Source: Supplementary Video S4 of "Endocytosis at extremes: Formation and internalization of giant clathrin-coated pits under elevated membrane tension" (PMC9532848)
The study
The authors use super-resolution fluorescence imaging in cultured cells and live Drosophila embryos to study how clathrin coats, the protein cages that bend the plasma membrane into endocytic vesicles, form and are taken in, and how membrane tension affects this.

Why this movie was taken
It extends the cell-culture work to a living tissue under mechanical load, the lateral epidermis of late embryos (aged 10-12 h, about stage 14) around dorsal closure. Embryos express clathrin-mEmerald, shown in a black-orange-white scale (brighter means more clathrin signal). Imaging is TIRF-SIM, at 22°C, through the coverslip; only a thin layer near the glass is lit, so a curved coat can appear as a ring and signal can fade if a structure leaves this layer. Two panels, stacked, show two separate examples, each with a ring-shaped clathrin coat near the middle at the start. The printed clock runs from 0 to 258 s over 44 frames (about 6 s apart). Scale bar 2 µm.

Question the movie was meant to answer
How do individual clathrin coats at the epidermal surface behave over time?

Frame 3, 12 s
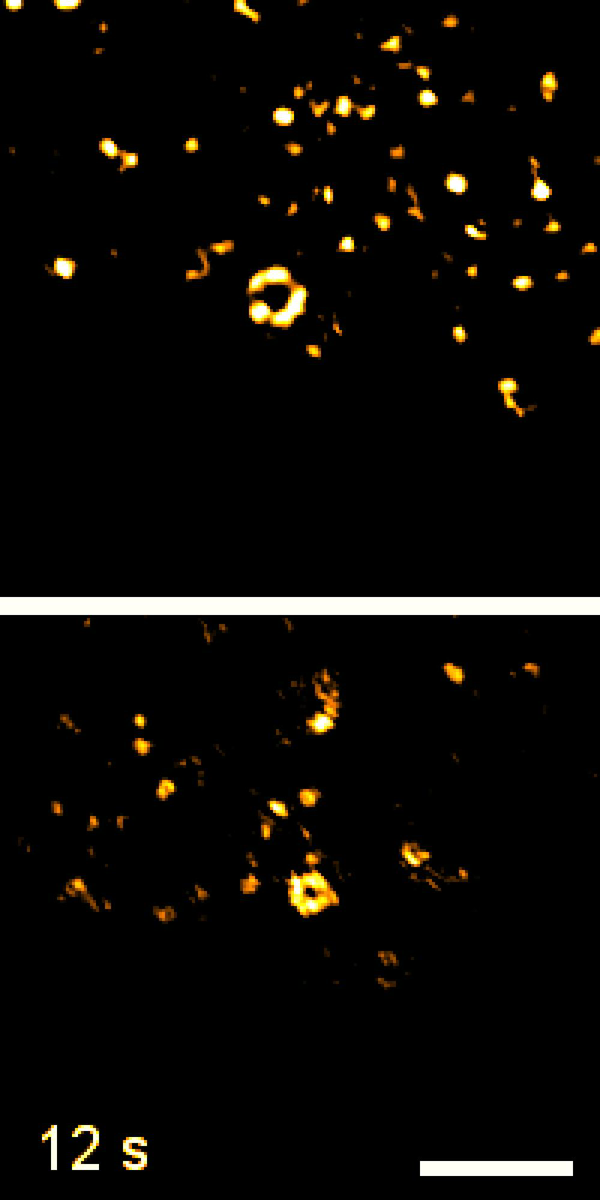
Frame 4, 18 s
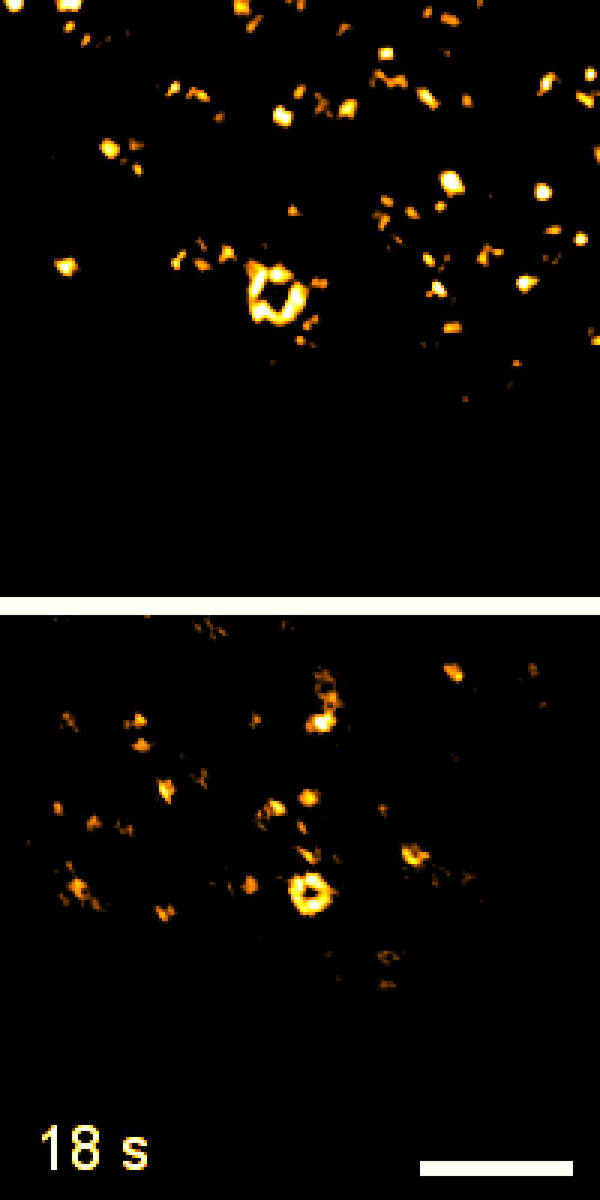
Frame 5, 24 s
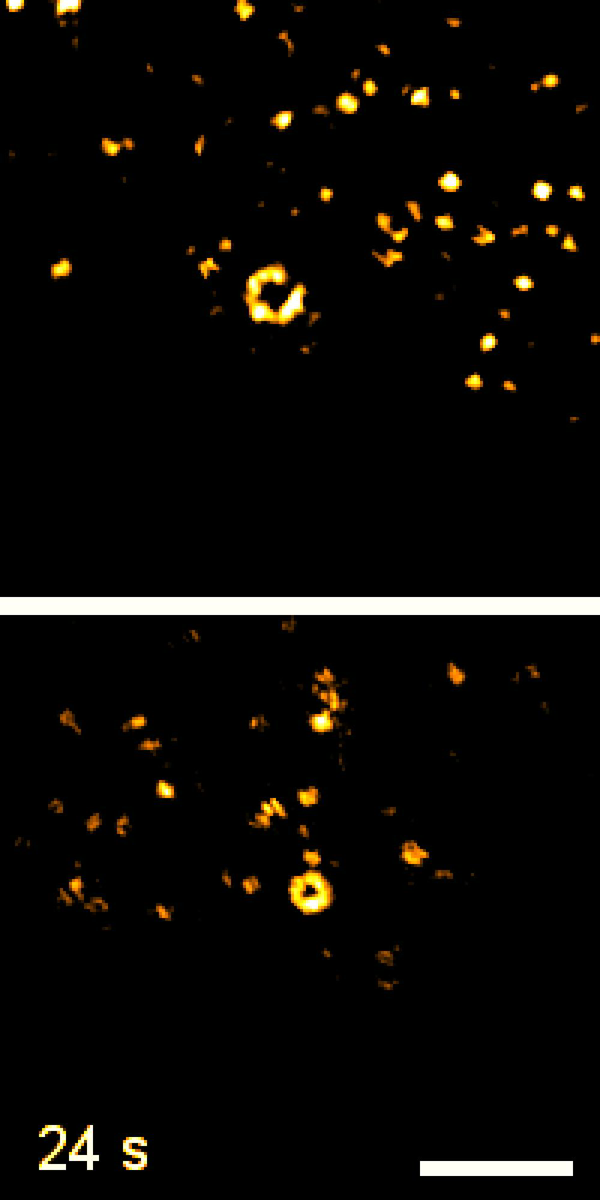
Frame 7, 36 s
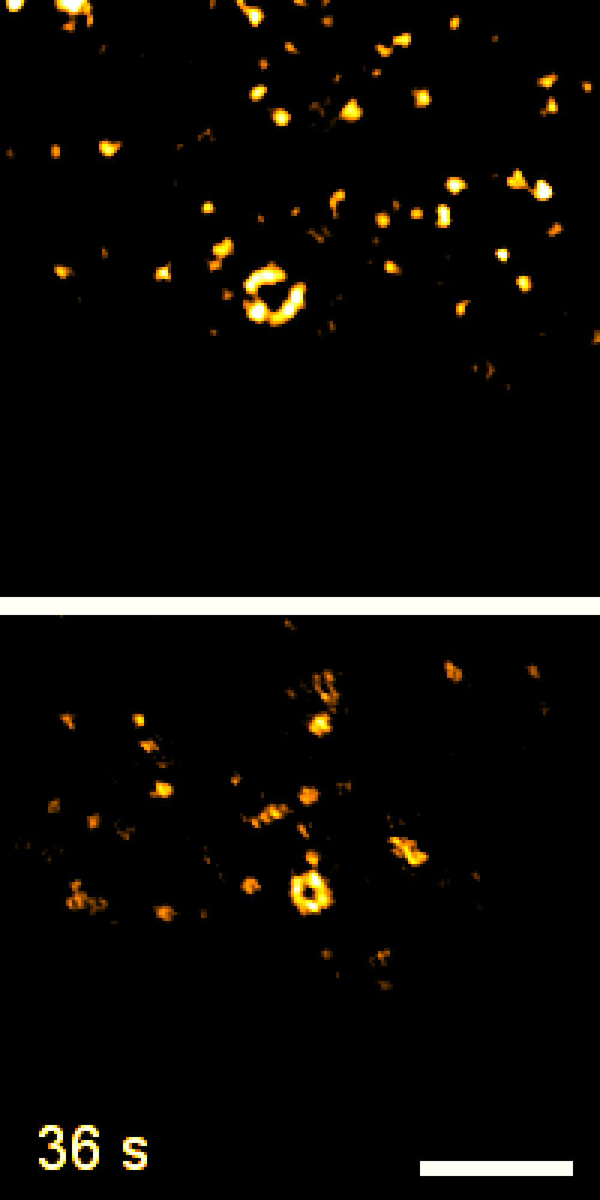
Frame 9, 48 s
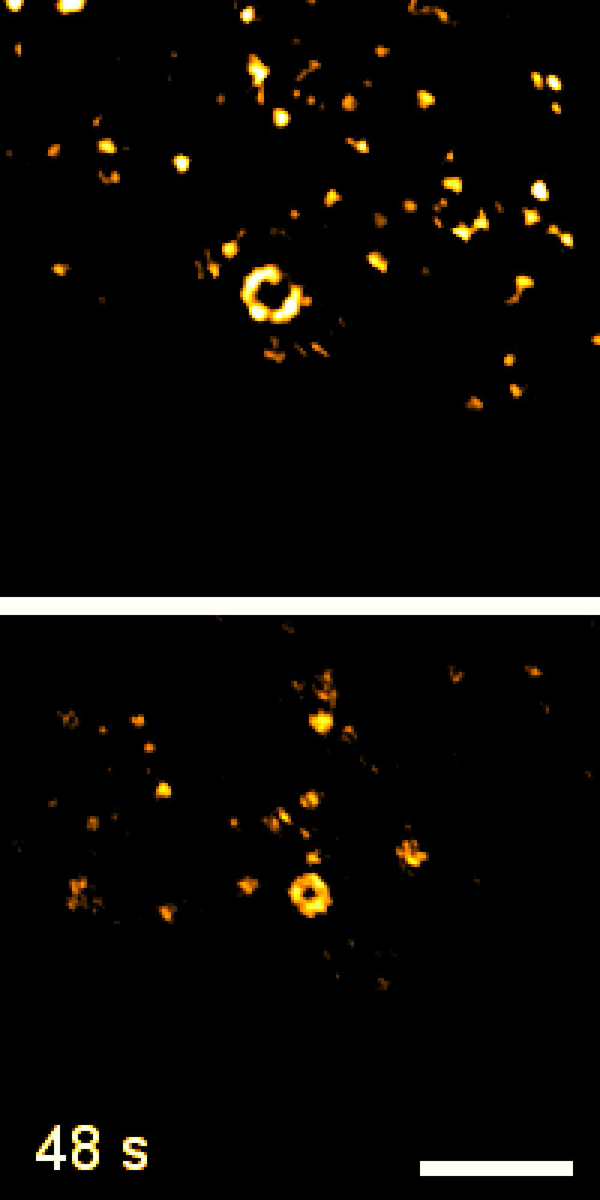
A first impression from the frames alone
A pit-sized clathrin hub stays at one rim position for over a minute and is lost one step before the coat splits. Seen: the compact patch noted at 12 s recurs at nearly the same rim position in most frames from 12 to 90 s, although the notes treated it as separate brief events. At 90 s it stands alone between two gaps. At 96 s it no longer stands out and the whole coat sits about 0.2 µm toward that side; at 102 s the coat is in pieces. Inference: the hub could be a stable sub-lattice or anchor, or a slowly maturing pit at the plaque edge. Its release or internalisation could have freed the rest of the lattice. The order of events is suggestive, but this is one coat.

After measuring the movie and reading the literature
Giant clathrin ring keeps one bright patch
One giant clathrin ring in fly skin kept a bright patch at the same rim position for about 90 seconds before it jumped sideways and broke, but another ring lost and regained such a patch nine times without breaking, so patch loss is not shown to trigger the break.

The test that the trigger idea needed came out against it. In ring 3 of Video S3, the bright sector levelled with the rest of the rim in 9 of 78 frames, and the ring was still there in the next two frames in 9 of 9 cases. That ring is noisier and its patch weaker, so some levellings are probably noise. The tests that could show what the patch is, with depth, AP2, actin or dynamin signals and faster frames, cannot be run on these movies.

What is seen is simpler. A giant coated pit looks like a ring in the thin lit layer. In the upper ring of this movie a compact patch stays at the lower left in 16 of 16 frames from 0 to 90 s. Its mean brightness is 1.62 times the rim, against 1.26 at the limit of chance. Gaps stay in place too, and the whole rim pattern still correlates at 0.69 after 72 s. Stable sites also occur in the lower ring and in two S3 rings, but not in the cultured-cell ring: 4 of 5 rings measured.

At 90 s the patch is cut off on both sides. At 96 s the ring lies 0.17-0.20 um to the left while its surroundings stay put. At 102 s it is in four pieces.

Whether the patch was lost at 96 s is open. Its contrast with the flanks disappears for every centre tried, because the neighbouring arc is now as bright. Its own brightness stays above the rim mean with eight centres but falls below it with a centroid centre. A bright spot at 102 s is displaced by about the ring's own movement. I infer that the patch was most likely carried along, but uptake of a split-off pit between frames remains possible. Since the patch was already cut off at 90 s, the break may have begun before the loss.

An anchor is unlikely: the patch is no steadier than the ring centre. The lower ring is only a weak echo, because its levelling precedes or coincides with the gap depending on sector width, and a deep dip comes earlier. Ring 1 of S3 levelled once, then opened and became a ring again.

The source paper reports the splitting, models breaks at discrete rim sites and shows pits budding from plaques. Plaques as sites of pit formation and one-sided actin are known. What is left is a modest description, the stable uneven rim of a giant pit, with its cause and consequence untested.

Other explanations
(1) A pit at the rim splits off at 90 s and is internalised by 96 s. For: isolated and vesicle-sized at 90 s; its old spot dims from 0.90 to 0.41; the paper shows pits budding from plaque edges in Fig 2C. Against: no depth, AP2 or dynamin signal; a bright left fragment remains. About 25%.
(2) The patch anchors the coat and its release or loss triggers rupture (the reader's idea). For: order in 1 ring, weak echo in the lower ring. Against: levelling without rupture in 9 of 9 cases in S3 ring 3 (that ring is noisier and its patch weaker, so some of these are probably noise); patch no steadier than ring centre; ring did not move when the patch was cut off at 90 s. About 5%.
(3) Tilt, focus or actin push at 96 s changes what the thin lit layer shows. For: whole-ring change in one frame. Against: neighbours stay in place and field signal is 0.88, against 0.82 one frame earlier. About 10%, overlapping the best explanation.
(4) SIM, saturation or bleaching artefact as the whole cause of persistence. For: rim mean falls 0.58 to 0.40 while the patch stays near white, which inflates its prominence; S3 ring 3 peaks near the same angle. Against: peaks at 135, about 40-80 and 230 deg in other rings. Under 5%.

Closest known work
Nearest is the source, PMC9532848 (opened): same movie, splitting, rim-strain model and pits budding from plaques. Left as new: only that the rim pattern of a giant pit is stable for a minute or more (upper ring, lower ring, S3 rings 1 and 3: 4 of 5 rings measured). PMC5511353 (opened): flat plaques are hubs where pits form and can break into smaller structures; no single rim site followed to breakup. PMC9217951 (opened): one-sided actin, directional lateral movement before scission; ordinary pits. PMC9576739 and PMC2731173: search abstract only.

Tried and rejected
Stage drift: field 1 px, ring 15 px. Repeated frames: none among adjacent upper-panel frames. Pure ring rotation at 96 s: r = 0.35 at best. Chance recurrence of the patch: rejected by the rotation null. Patch steadier than ring: not found. Patch loss as a predictor of rupture: came out against, 9 of 9 in S3 ring 3, while the same script does flag the upper ring at frame 17 and the lower ring at 25-26. Sector brightness at 96 s: depends on centring. A script failed on memory and was rerun.

